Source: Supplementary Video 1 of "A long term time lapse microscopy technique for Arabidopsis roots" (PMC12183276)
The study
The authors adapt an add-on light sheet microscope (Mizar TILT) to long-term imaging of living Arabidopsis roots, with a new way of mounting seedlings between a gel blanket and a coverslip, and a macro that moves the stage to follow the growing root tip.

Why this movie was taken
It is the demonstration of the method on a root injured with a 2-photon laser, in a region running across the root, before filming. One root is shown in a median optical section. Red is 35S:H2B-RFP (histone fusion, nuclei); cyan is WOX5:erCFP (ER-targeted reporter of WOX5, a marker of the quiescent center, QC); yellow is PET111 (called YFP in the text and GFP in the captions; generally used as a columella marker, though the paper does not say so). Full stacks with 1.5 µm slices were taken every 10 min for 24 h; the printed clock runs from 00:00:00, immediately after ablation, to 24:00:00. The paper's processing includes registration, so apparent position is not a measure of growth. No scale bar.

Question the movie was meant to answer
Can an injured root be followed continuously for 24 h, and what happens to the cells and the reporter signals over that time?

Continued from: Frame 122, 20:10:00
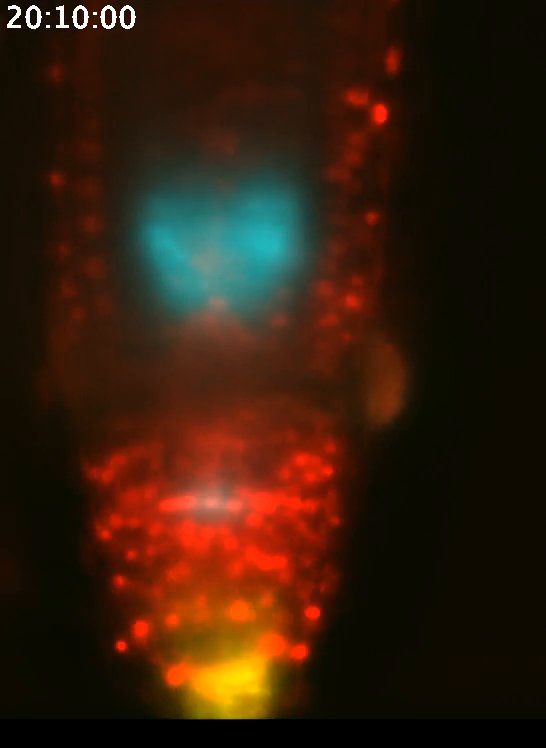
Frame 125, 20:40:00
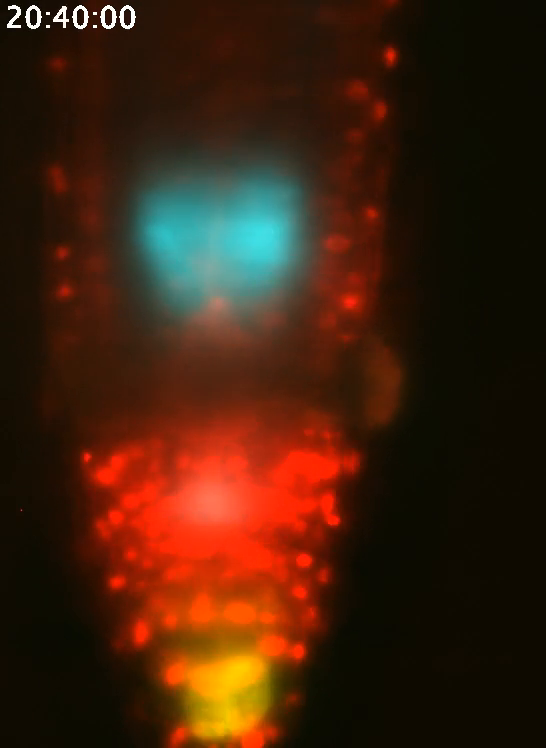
The root most likely keeps its two-domain state, with WOX5 still strong in the stele above the cut and no compact new QC. Both lobes brighten, mainly in the last 10 minutes and most on the side of the expelled material. Their outlines barely change while the core nuclei between them blur, so a shifted section revealing accumulated ER-CFP is likelier than a burst of transcription. The core brightens as much as the lobes and nearly matches the weaker one, so the domain now reads as one broad cup with two brighter shoulders. Out-of-focus signal may fill part of that core.

The old QC retains WOX5, although its ordered nuclear row disappears into an H2B-RFP flare that builds over the half hour. Nuclei above the wound brighten only slightly, so the flare is mainly local, probably from uneven illumination or focus rather than division.

Small nuclei reappear at the rootward wound margin near the expelled material, supporting surviving cells that drift in and out of section. The gap stays unfilled. Rootward, more of the cap enters the field: PET111-positive columella tiers keep their spacing, flanked by PET111-poor nuclei, probably lateral root cap.

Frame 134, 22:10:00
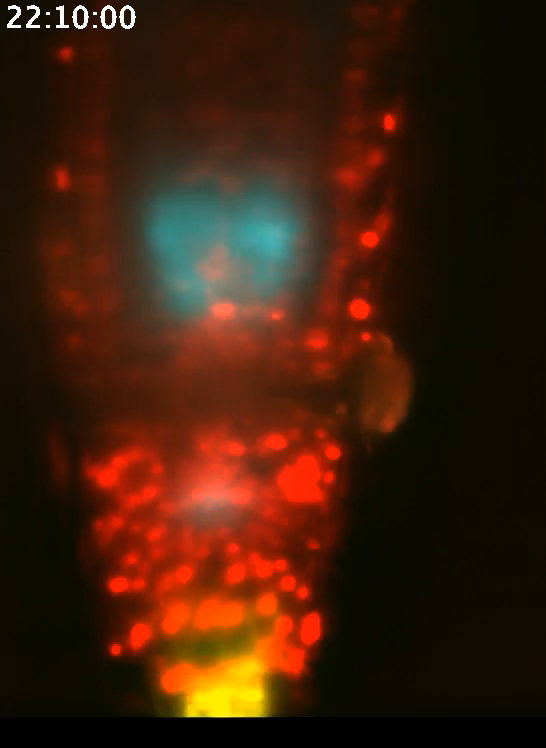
The stele above the cut keeps its broad WOX5 domain, and the clearest new evidence is that nucleated cells lie closer to the wound than I could establish before. By 22:10 two sharp H2B-RFP nuclei sit at the shootward tip of the dome, with others in the stele core and in the outer file beside the expelled material. They appear together within ten minutes, so a new section has probably revealed surviving cells rather than newly divided ones. At least the dome's tip is therefore not simply dead stele.

WOX5 is strong until 21:20, when weaker signal links the lobes across the core, then dims through 22:10 without shrinking much. The changed section could explain this. Gradual down-regulation is possible, but no compact QC has emerged.

As the H2B-RFP flare subsides, the old QC's small WOX5 patch becomes clearer, still in place. PET111-positive columella tiers keep their order, and the wound stays essentially unfilled.

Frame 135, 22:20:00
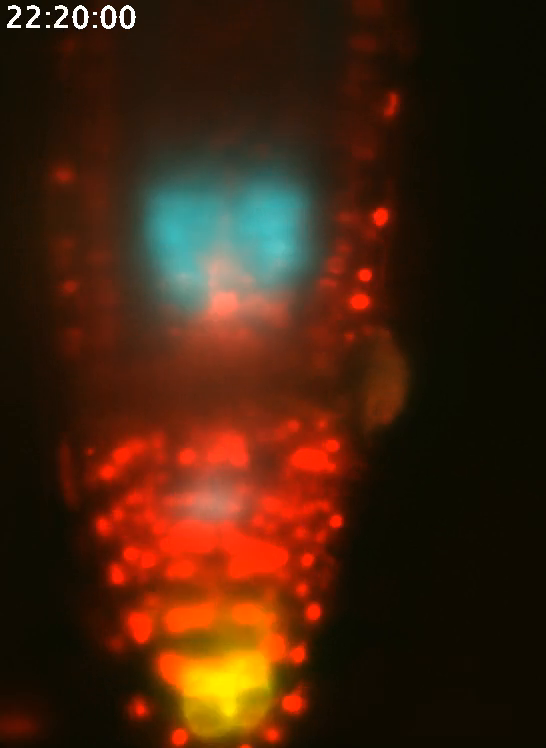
The root most likely keeps its two-domain state, and the rebound of WOX5 above the cut argues against the gradual down-regulation I allowed for at 22:10. Both lobes brighten within ten minutes, become nearly equal and keep almost the same extent, so the earlier dimming was probably optical. The core between them rises as well, to more than four fifths of the lobes, so this is one broad domain rather than two separate patches, still without a compact QC. One bright nucleus-like spot persists at the dome's tip while its neighbour blurs, giving some support to surviving cells there.

The old QC's WOX5 stays in place but diffuse. Nuclei still lie between it and the wound, so some cells shootward of the QC probably survived. Just rootward, large H2B-RFP nuclei flare and merge across the probable columella initials and daughters, too abruptly for division.

More of the cap is now in view: distal columella cells are still PET111-positive, with PET111-poor nuclei, probably lateral root cap, around them. The wound stays unfilled.

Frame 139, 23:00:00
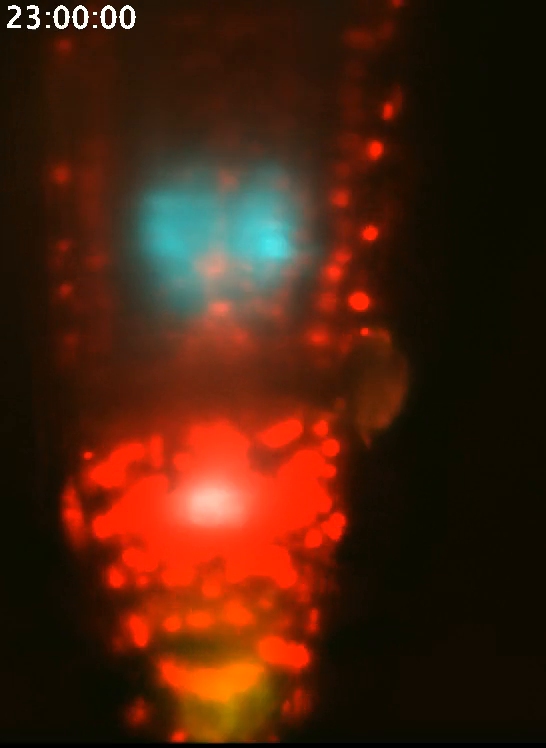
The root most likely keeps its two-domain state, since the largest change is another H2B-RFP flare around the old QC. It builds from 22:30 until nuclei merge across several tissues by 22:50, too broadly for division. The WOX5 spot inside it brightens too and stays compact and in place, so the QC group still carries reporter, but renewed transcription cannot be separated from better focus or illumination.

Above the cut, both WOX5 lobes brighten at 22:30 to 22:40, then return to roughly their earlier level within unchanged limits. By 23:00 the lobe on the side of the expelled material contains a small, brighter focus. This could be a few strongly expressing cells, but one frame does not establish a forming QC. Nucleus-like spots persist along the stele core to the dome's tip, further supporting surviving cells there.

In the columella, smaller nuclei replace large ones within the same tier, again suggesting a new section. PET111 dims unevenly but remains distal, and the wound stays unfilled.

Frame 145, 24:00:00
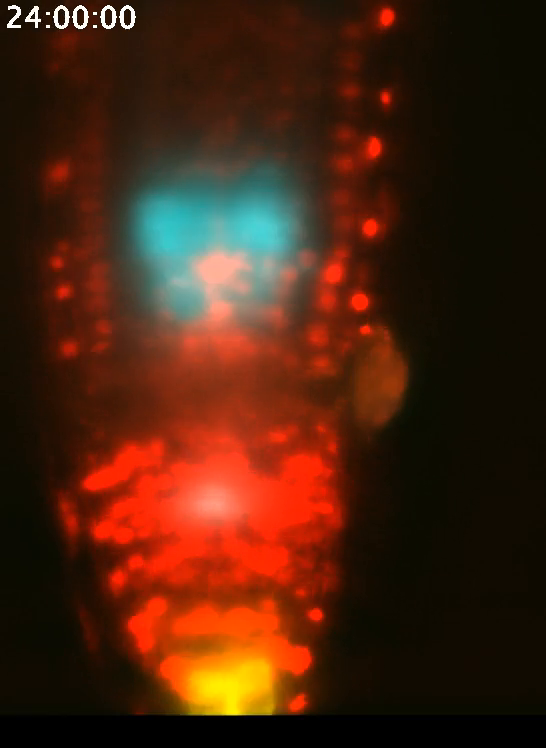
After 24 h, the root ends with two WOX5 domains on either side of an unfilled wound: it has altered gene expression above the cut but has not visibly rebuilt a niche. The focus in the lobe beside the expelled material brightens at 23:10, fades to a streak by 23:40 and is gone by 23:50, so it was not a forming QC. Both lobes then brighten to near equality, joined across the stele core by signal only slightly weaker. This fits stele cells made competent by trapped auxin but not yet condensed into a QC, though auxin was never imaged. No PET111 appears above the cut; in a similar two-photon isolation of the root tip, it returned there at 20 h in one root and 28 h in another (PMC10760015), so its absence does not mean regeneration failed.

Within the rootward core, H2B-RFP nuclei brighten into a cluster during the last 20 minutes. This supports surviving stele cells there, but the change is too quick to show proliferation.

The old QC keeps its WOX5 spot as the surrounding flare subsides and partly returns, whether or not the reporter is still transcribed. PET111 recovers strongly in the distal columella from 23:40, so cap identity outlasts the cut. The columella tiers end about a quarter farther from the QC than they began, so the isolated tip has kept growing in length.

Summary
The root meristem depends on a small QC that keeps neighbouring initials undifferentiated, and in other work auxin flowing through the stele helps position WOX5 there. The laser removed H2B-RFP nuclei from a band across the root just shootward of the QC. That gap stayed essentially unfilled for 24 h, which fits cell death with no visible repair by division or migration. Some nuclei between QC and wound, and in the stele at the other edge, came into view later and probably mark survivors.

WOX5 at first marked only the old QC. Faint signal appeared in the stele above the cut just after 05:00, formed two clear patches by 11:20 and rivalled or exceeded the old QC by about 14:20. By 20:40 it was one broad cup with two brighter lobes, not a compact niche. Auxin trapped above the cut is a probable cause, but auxin was not imaged. The old QC signal halved in the first hours, fell again after 05:50, was weakest near 18:00 and partly rose later, without disappearing. PET111 stayed in the distal columella and never appeared above the cut. The isolated tip kept growing: its columella tiers moved about a quarter farther from the QC, while its width hardly changed.

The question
The movie answers the first part clearly: one injured root was followed from 00:00 to 24:00, with the wound, QC and most of the cap kept in view. It answers the second only partly. Slow reporter changes are convincing: new WOX5 above the cut (absent at 00:00, present at 11:20, strong at 20:10 and 24:00), reporter persistence in the old QC, and PET111 in the columella. Cell behaviour is less clear. Abrupt brightness and section changes, such as the step in WOX5 at 18:30 and the H2B-RFP flare at 23:00, prevent reliable tracking of individual cells, so no division or new cell fate was established. The distal cap sometimes left the field, and regeneration was incomplete when filming ended.

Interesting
1. The new WOX5 domain lies back from the wound and is brightest on either side of the stele core. The core holds about four fifths of the lobes' signal late in the movie, so it looks emptier than it is where bright nuclei overlie it. A ring or cup of outer-stele cells may be especially competent to respond. I am fairly confident of the induction, less of its geometry. Transverse views of the existing stacks, with auxin-response and stele markers, would test this.

2. The old QC retains WOX5 while a second domain forms, and its signal about doubles from its low near 18:00 to 23:00. The isolated tip may keep or renew its own niche, or long-lived ER-CFP may outlast transcription and the late rise may reflect a better-lit section, since H2B-RFP brightened there too. Persistence of signal is well supported; QC function is not. A destabilised WOX5 reporter or RNA in situ hybridisation, plus division tracking, could separate these.

3. The PET111-poor zone between QC and columella widens steadily, and the same tier of nuclei moves outward with the PET111 boundary. The cells there are therefore probably enlarging or dividing rather than merely losing PET111 signal. Farther above the wound, outer-file nuclei also spread apart while those at its edge do not, so the cut may locally suppress elongation. Confidence is good for the movement, low for its cause. Counting cells per tier in full stacks, with an uncut control, would test it.

